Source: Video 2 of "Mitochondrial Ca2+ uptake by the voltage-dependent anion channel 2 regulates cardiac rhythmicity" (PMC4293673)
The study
The authors use zebrafish embryos of the mutant line tremblor (tre), in which the gene for a cardiac-specific sodium-calcium exchanger (NCX1h), a protein that moves calcium out of heart muscle cells, is defective. They screen chemical compounds on these embryos and study how heart muscle cells handle calcium.

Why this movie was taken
It shows the heart of a living tremblor embryo at 2 days post fertilization (dpf). The caption mentions no compound treatment; companion movies show a wild-type embryo and embryos given a compound. It is a single view that looks like ordinary transmitted light, with no fluorescent marker visible, so the colours do not report a molecule. The heart is the outlined structure near the middle of the frame; the caption does not say which part is which chamber. There are no labels, clock or scale bar in the frames seen. The file has 330 frames of 960 by 540 pixels; the frame interval and scale of this movie are not stated.

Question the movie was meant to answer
How do the walls of the heart move over time in this embryo, and how does movement in one part relate to movement in other parts?

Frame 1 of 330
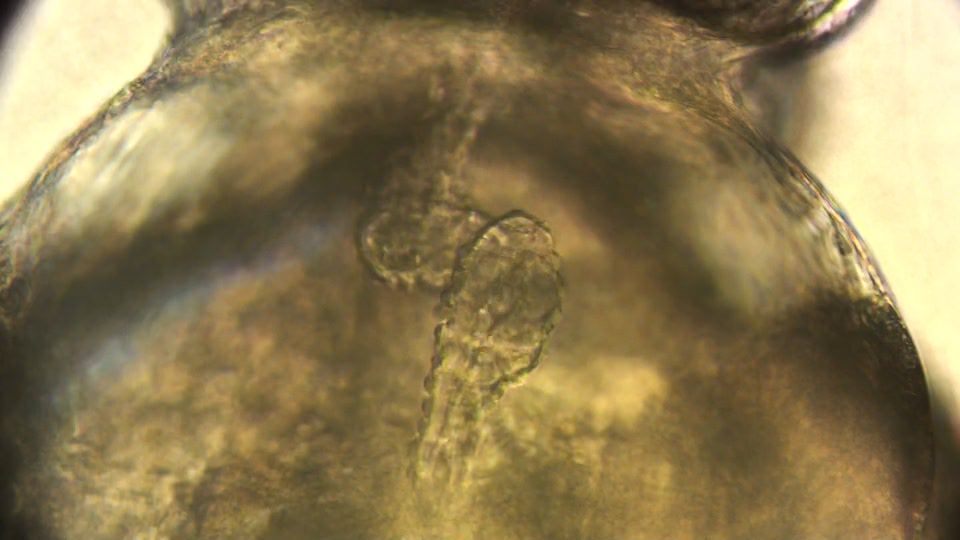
The embryonic heart here is a looped two-chamber tube, with a thin muscle layer wrapped around an inner endocardial lining. The large chamber tapering back over the yolk is probably the atrium with its inflow end. The smaller, partly overlapped chamber, continuous with a narrow tube toward the head, is probably the ventricle and outflow tract; this assignment rests on anatomy, not on a marker.

In a normal 2 dpf heart, pacemaker cells at the inflow end start each beat. Excitation spreads through gap junctions, pauses at the atrioventricular canal, then crosses the ventricle. Calcium rises in each cell to drive contraction, and is then pumped back into the sarcoplasmic reticulum or expelled by NCX1h. Without working NCX1h, calcium extrusion should fail, and other work on tremblor describes unsynchronized, fibrillation-like twitching. The movie tests whether wall segments move together, in sequence or independently.

At this instant both chambers hold open outlines, neither collapsed as in a full squeeze. The wall is scalloped, especially along the inflow side, where small bulges are probably individual muscle cells, rounded or locally contracted. One frame cannot separate relaxation from arrest or weak local twitching.

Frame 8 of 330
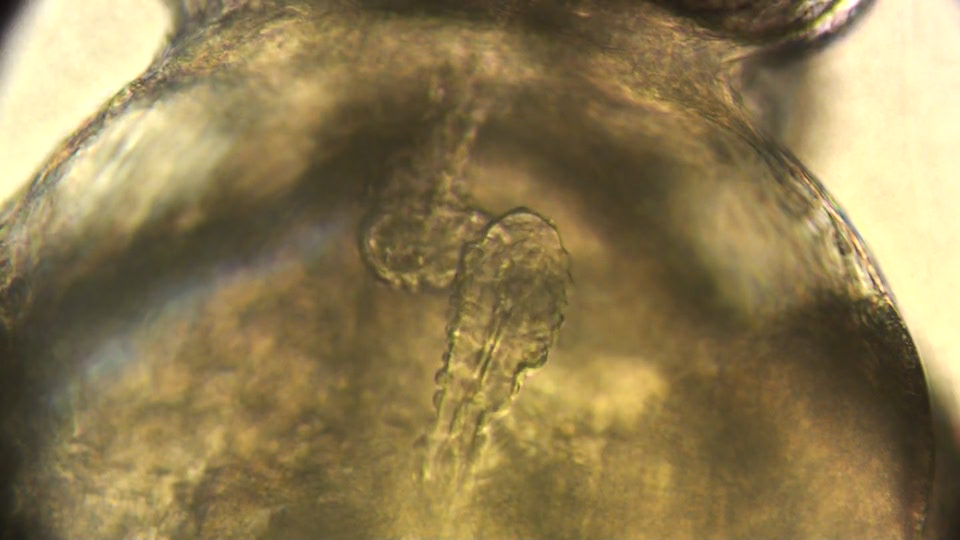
The inflow half of the presumed atrium is tightening, while the presumed ventricle stays still. The atrial wall on the side nearer the ventricle shifts inward, and the inner lining is drawn into a narrow, paired slit that lengthens progressively from the inflow into the middle of the chamber. The outer wall narrows only slightly, and the domed far end stays open and leans away from the ventricle. This is a partial squeeze, not a full atrial emptying.

The atrial muscle cells near the inflow are probably contracting as their calcium rises, pressing the endocardium inward across the cardiac jelly. The dome may simply be pulled along or receiving displaced fluid. The slit's advance could mark a contraction spreading from the inflow, although tilting of the chamber through focus could also reveal it.

The ventricle's outline hardly changes, so no beat has followed here. Normal atrioventricular delay could explain that as well as failed coupling; later frames must decide.

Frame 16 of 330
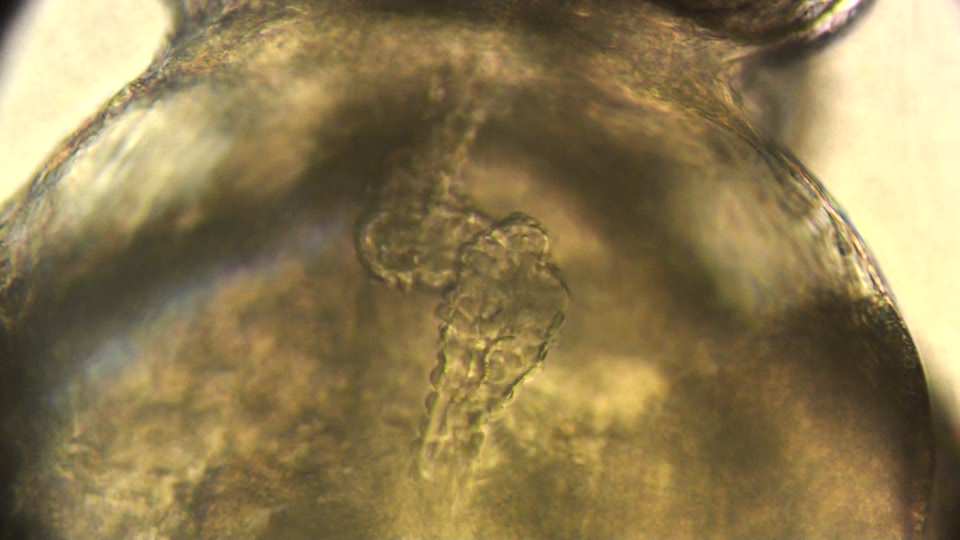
The contraction has reached the far, domed end of the presumed atrium while the middle of the chamber gives way, so one chamber holds segments in opposite phases. Most of the change is quick: the dome shrinks to a small rounded knob, set off by a notch in its outer wall, and then largely holds that shape. Meanwhile the mid-chamber's outer wall bulges, the endocardial slit retreats toward the inflow and its upper end flares open, and the scalloped wall below is pulled straighter.

The dome's muscle cells are probably shortening and pushing fluid back into a relaxing or weakly contracting middle, which would stretch passively. The inflow-then-dome order fits a slow travelling wave, but also separate patches firing in turn; repeats are needed to tell. Either way, fluid is probably shuffled within the chamber more than ejected.

The presumed ventricle shifts only slightly, probably dragged by its neighbour, and still shows no clear squeeze. A missing ventricular response is becoming more plausible, though delay remains possible.

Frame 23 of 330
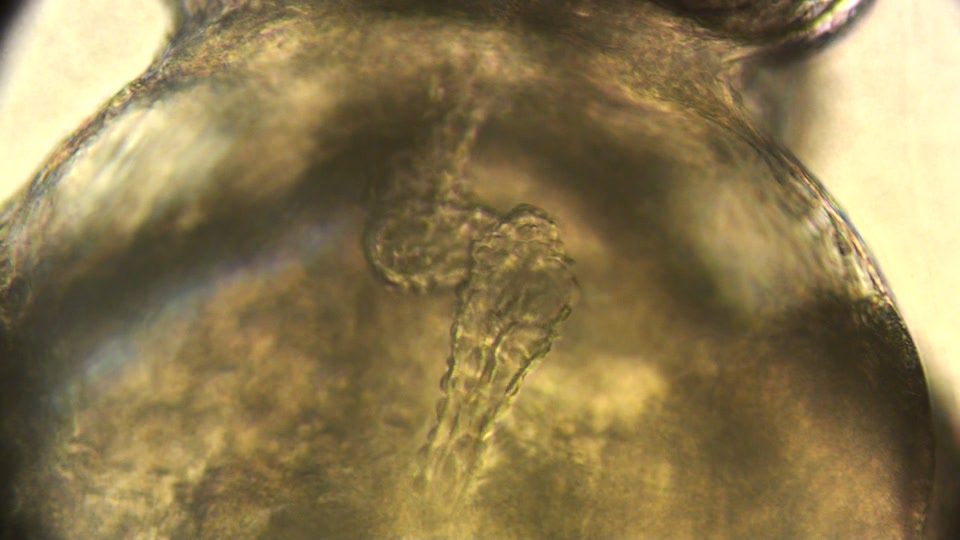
The atrial wall that faces the ventricle is being pulled inward again, more strongly than before, while the dome still holds most of its contracted, knob-like shape. This wall moves in step by step along much of its length. The part between limb and middle narrows, the limb nearest the inflow mostly swings sideways, and the endocardial lining is drawn back into paired lines reaching toward the middle. The dome broadens only slightly and its notch softens, and the middle stays distended on its outer side.

The first squeeze came with an open dome and this one with a tight dome, so it is probably a later step of the sequence and not simply the first squeeze repeated. Muscle cells along this wall are probably shortening while the dome has yet to let go. The dome relaxes slowly or incompletely, which could reflect calcium lingering in cells lacking NCX1h, although shape alone cannot show calcium.

The presumed ventricle is drawn toward the atrium by about a tenth of its width and tilts a little, while keeping its shape, so it is probably being towed; there is still no clear beat of its own.

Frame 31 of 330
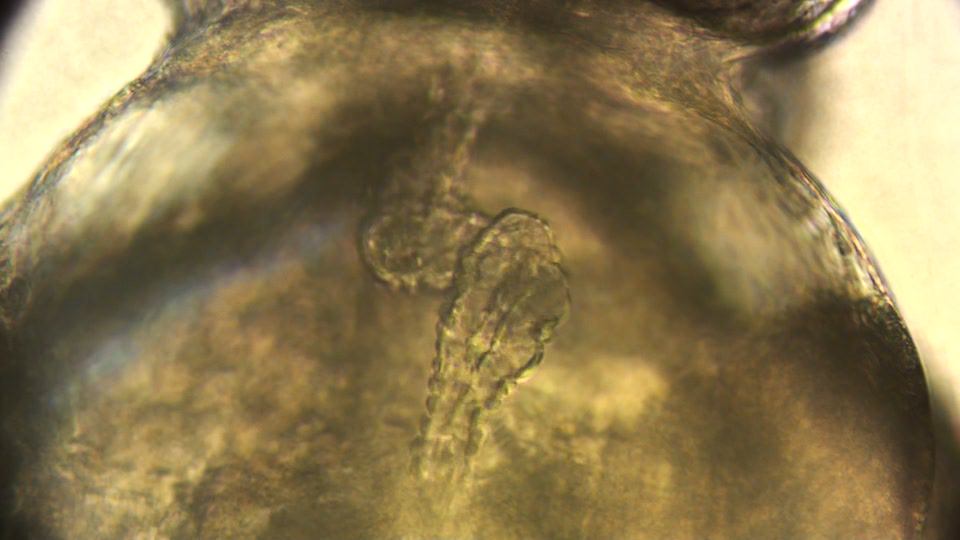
The dome of the presumed atrium is relaxing rather than tightening afresh, while contraction is now probably local to the outer wall where the inflow limb meets the mid-chamber. The dome broadens gradually and its notch smooths out, so the earlier knob was a reversible contraction that lets go slowly, not a fixed deformation. Lower down, the outer wall draws inward and crumples into a sharp step, late in the interval, but the opposite wall moves out toward the ventricle. The inflow limb therefore mostly swings sideways with little net narrowing, and the middle widens.

One wall pulling in while its partner gives way suggests that cells around the same ring are not shortening together; twisting of the limb could contribute. Fluid is probably being pushed into the slack dome and middle. The inflow-to-dome sequence has not repeated so far, although a delayed dome contraction could still follow.

The presumed ventricle swings back with the atrial wall that had drawn it in, without changing its shape, so atrial movement still evokes no visible beat there.

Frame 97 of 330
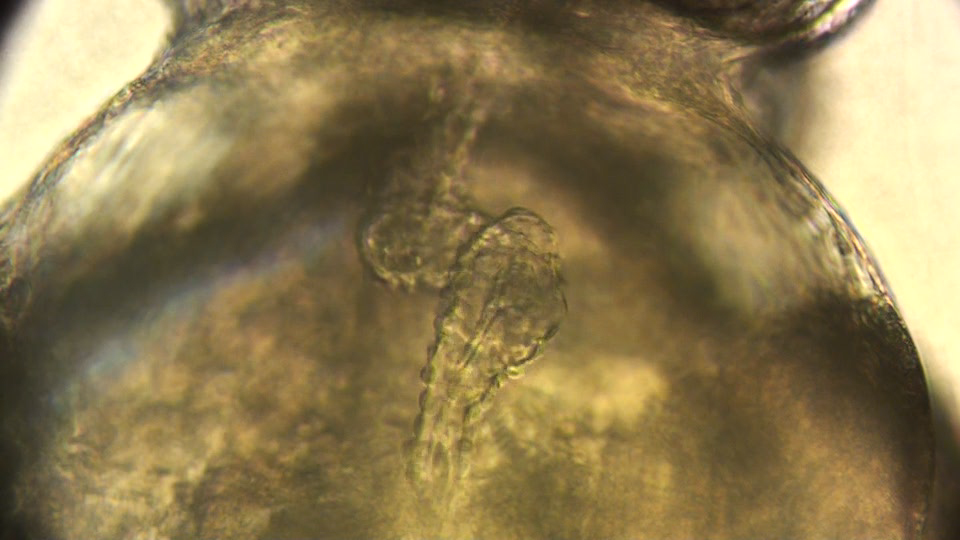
The presumed atrium is passing through an ordered cycle of local contractions, and its dome now does tighten afresh, once in each of two rounds about 30 frames apart. In each round the outer wall first steps inward at the limb junction, with the limb narrow, the endocardial slit drawn long and the dome broad. About 10 frames later the dome shrinks to a notched knob while the middle bulges. Then the wall facing the ventricle is pulled in and straightens, before the dome reopens. By the end the outer wall is stepping inward for a third time.

This supports a recurring junction-then-dome order, with the ventricle-facing wall last. It could be a slow, poorly conducted wave, a circulating one, or linked patches firing in turn; wall motion cannot separate these. Muscle cells are therefore still being excited and recovering, but one region relaxes as another shortens, so the atrium never empties fully and fluid probably shuttles inside it.

The presumed ventricle rocks toward the atrium with each inward pull but keeps its width throughout, so simple atrioventricular delay is now unlikely. It is probably uncoupled, inexcitable or held by calcium overload, which shape cannot distinguish.

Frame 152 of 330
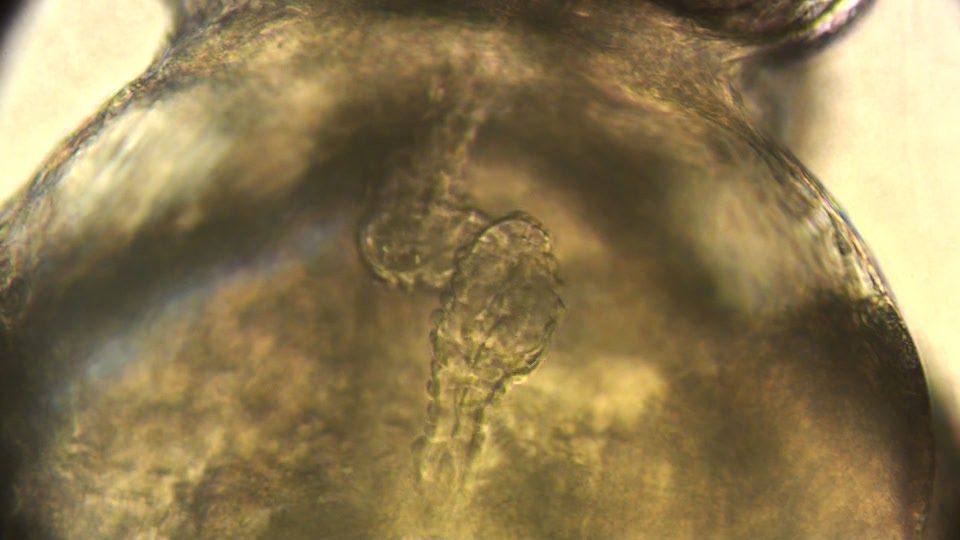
The presumed atrium is still repeating the same staggered cycle, with no sign of either recovery to a whole-chamber beat or arrest. Its outer wall pulls in as a step at the limb junction while the dose of filling there leaves the dome broad. The dome then tightens to a notched knob as the step smooths out and the middle bulges. The wall facing the ventricle is pulled inward next, and finally the dome reopens while the junction steps in again. The dome tightens twice, again about 30 frames apart.

That this order and spacing persist suggests the muscle patches are not firing at random. They are probably still coupled, or carry a slow or circulating wave, although passive stretch could also link their movements. The repeated release shows that these cells still relax despite the NCX1h defect, probably using other routes such as reuptake into the sarcoplasmic reticulum.

The presumed ventricle keeps its outline throughout, showing no visible beat. It rocks toward the atrium by about a tenth of its width each time the facing atrial wall pulls in, probably because it is towed.

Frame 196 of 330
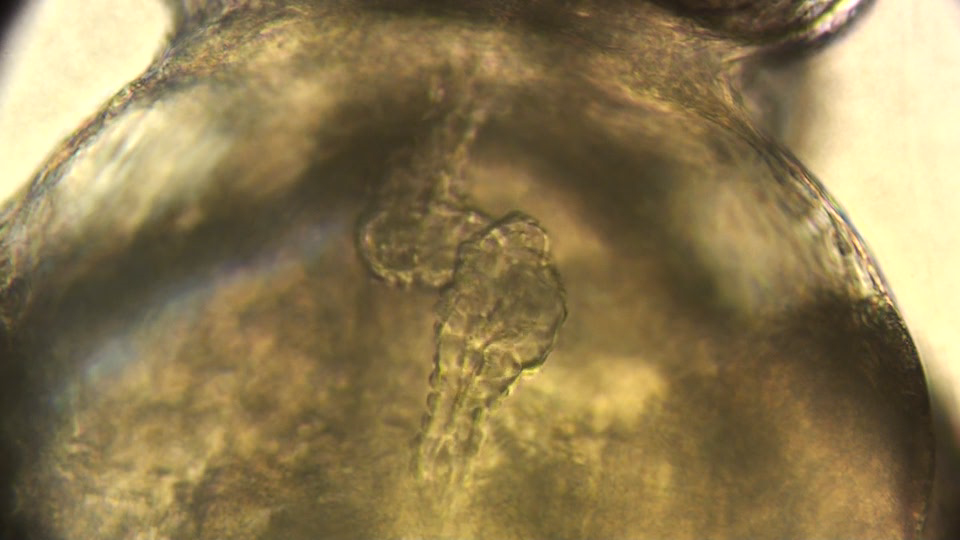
The presumed atrium is still excitable and its dome keeps the established beat, but the outer wall at the limb junction now keeps looser time. In the first round the junction steps inward while the dome is broad, the dome tightens as that wall rounds out, and the wall facing the ventricle is then pulled in. In the second, the junction folds sharply under a broad dome and the dome narrows again about 30 frames after its last tightening. This time the step has not smoothed out, so a small dome, a swollen middle and a stepped junction are present at the same moment.

The variation therefore lies mainly in how long the junction stays drawn in, not in when the dome contracts. That fits muscle patches following one shared rhythm with uneven recovery, although shifted fluid swelling the middle against a narrow limb could also make a step. Calcium mishandling without NCX1h could produce uneven recovery, but wall motion cannot show it.

The presumed ventricle is rocked toward the atrium once and keeps its rounded outline, still without a visible beat.

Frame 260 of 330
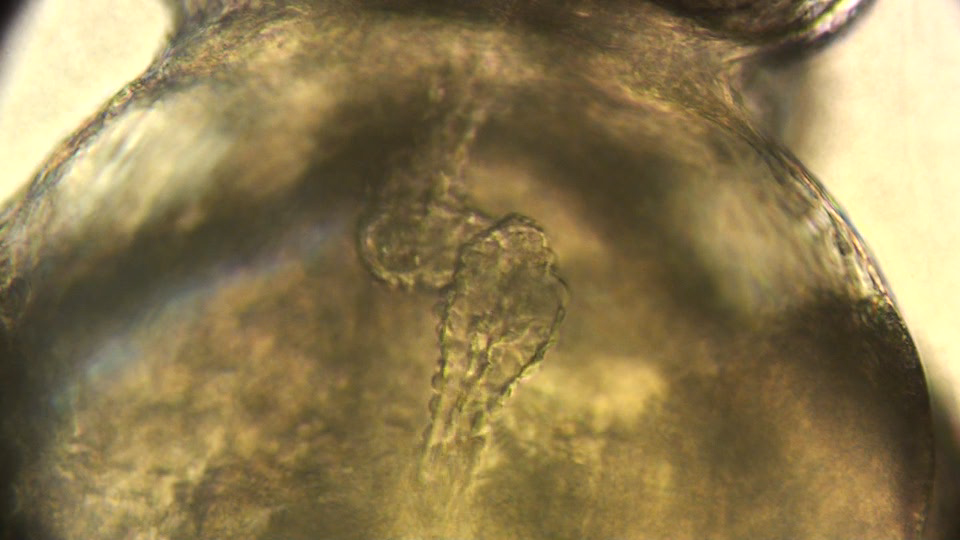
The presumed atrium completes two more rounds of the same ordered cycle, so the lingering junction step seen before was a passing variation, not a steady decay. The dome starts as a notched knob, which tightens as the wall facing the ventricle is pulled in. It then broadens gradually while the outer wall crumples into a sharp step below the middle, and it tightens again as that wall straightens. The whole sequence then repeats, and the dome is tightening once more at the end, still about 30 frames after the previous time.

Before the outer wall straightens, the step shifts toward the inflow and the middle fills out behind it. Muscle at the junction is probably relaxing in turn while fluid is pushed back from the dome, although a contraction travelling backward could look similar. Such opposed phases would favour shuttling over ejection. The steady order and spacing suggest coupled patches following one driver or a circulating wave, not independent cells.

The presumed ventricle is towed toward the atrium twice and keeps its rounded, scalloped outline, still with no visible beat.

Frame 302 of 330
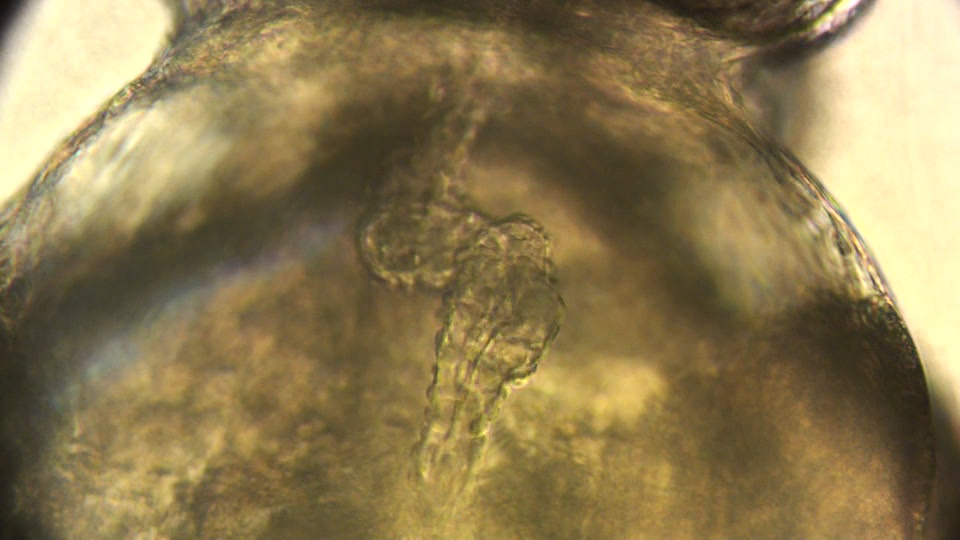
The presumed atrium is still being excited region by region on its regular cycle, but the dome is now slower to reopen. The wall facing the ventricle is first pulled in beside a tight dome. The dome then becomes broad and smooth while the endocardium forms a long paired slit and the outer wall at the limb junction folds into a sharp step. The step disappears quickly, the slit retreats toward the inflow, and the dome tightens into a notched, wrinkled knob, about 30 frames after its last tightening. The ventricle-facing wall is pulled in again, and by the end a new step is forming at the junction before the dome has clearly reopened.

The onset of dome contraction therefore keeps time while its release varies. Slow calcium removal without NCX1h is a plausible cause, which shape cannot test; uneven loading by shifted fluid is another. Overlapping contractions of dome and junction would probably trap fluid in the swollen middle.

The presumed ventricle rocks toward the atrium with each pull and keeps its scalloped outline, with no visible beat.

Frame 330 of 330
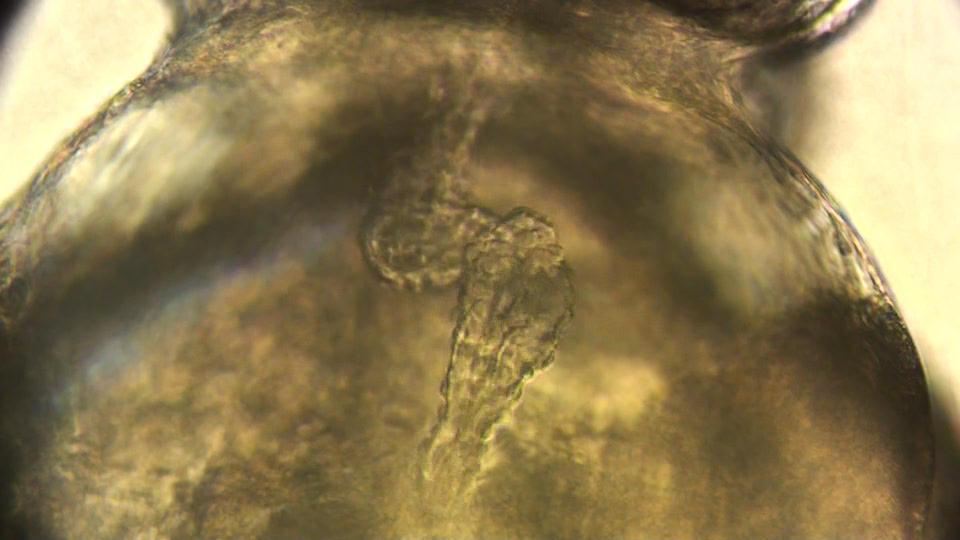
The presumed atrium is still contracting region by region as the movie ends, with the dome on its usual beat and an extra inward step at the junction. The dome first reopens broad and smooth while the outer wall steps in at the limb junction. The step then smooths toward the inflow, and the dome tightens to a knob about 30 frames after its last tightening. A second, shallower step forms and straightens out while the dome still looks tight and wrinkled. Finally the wall facing the ventricle straightens and is pulled inward, and the mid-chamber narrows.

The second step could be a further local contraction at the junction, or only the swollen middle bulging above a narrow limb. Because the dome has not missed a turn, wall motion gives no sign that waves are blocked on the way to it. Impaired calcium removal without NCX1h is a plausible root of the uneven junction timing, but wall motion cannot show calcium.

The presumed ventricle is towed toward the atrium once more and keeps its shape to the end. Atrial regions move out of step with one another and no visible ventricular beat follows, so the heart probably pumps little blood forward.

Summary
In a normal embryonic heart, inflow pacemaker cells excite the atrium, then, after a delay, the ventricle. Muscle calcium rises and is cleared each beat, partly by NCX1h. In this tremblor heart, the presumed atrium (named from anatomy) stays active but squeezes in parts, in an order that repeats about every 30 frames for all 11 rounds of the movie. The outer wall steps inward at the limb junction while the dome is broad (frame 97). About 10 frames later the dome tightens to a knob while the middle bulges (near frames 15, 47, 77, 108 and so on, to 320). About 8 frames after that, the wall facing the ventricle is pulled in (near frames 23, 55, 84, 116 and so on, to 328). The dome is the steadiest part (29 to 32 frames between tightenings); the junction is the least regular. There is no arrest and no whole-chamber beat. The presumed ventricle rocks toward the atrium with each pull, by about a tenth of its width, but never visibly squeezes. Fluid probably shuttles within the atrium. The frame interval is unknown, so no rate can be given.

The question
The movie answers this partly. Atrial regions move repeatedly and out of step, but their relation is ordered: junction, then dome, then ventricle-facing wall. The exceptions are lingering or extra junction steps (around frames 196 and 323) and one late reopening of the dome (frame 302), while the dome's tightenings keep time. The presumed ventricle moves as a nearly rigid body, tilting by a few degrees. Its projected area varies by only a few percent, against roughly a fifth in parts of this atrium and a fifth or more in the wild-type heart, so it is probably towed. This agrees with other work describing tremblor fibrillation as more prominent in the atrium, with no circulation [PMC8779270], although a repeating order is more regular than the word fibrillation suggests. Wall motion cannot separate active shortening from passive stretch or tilt, and one focal plane could hide faint ventricular twitching.

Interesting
1. All atrial regions share one period of about 30 frames and a nearly fixed order. A pacemaker may survive and drive slow, patchy conduction, or a wave may circulate around the chamber at a stable period. The regularity is fairly certain, the cause is not. Voltage mapping, or laser ablation of the inflow pacemaker, would separate these.

2. The presumed ventricle shows no visible beat while the atrium stays active. It may be inexcitable, uncoupled or calcium-overloaded. I am confident about the missing squeeze, much less about why. Imaging a calcium indicator and pacing the ventricle directly would test this.

3. The dome contracts on time in every round, yet its release and the junction's inward step vary (frames 196, 302, 323). Uneven relaxation or shifted fluid could explain this better than waves failing to reach the dome. Confidence is low, since one focal plane can mislead. Fast volumetric imaging with calcium and voltage reporters, plus regional restoration of NCX1h, could show whether calcium removal sets this difference.

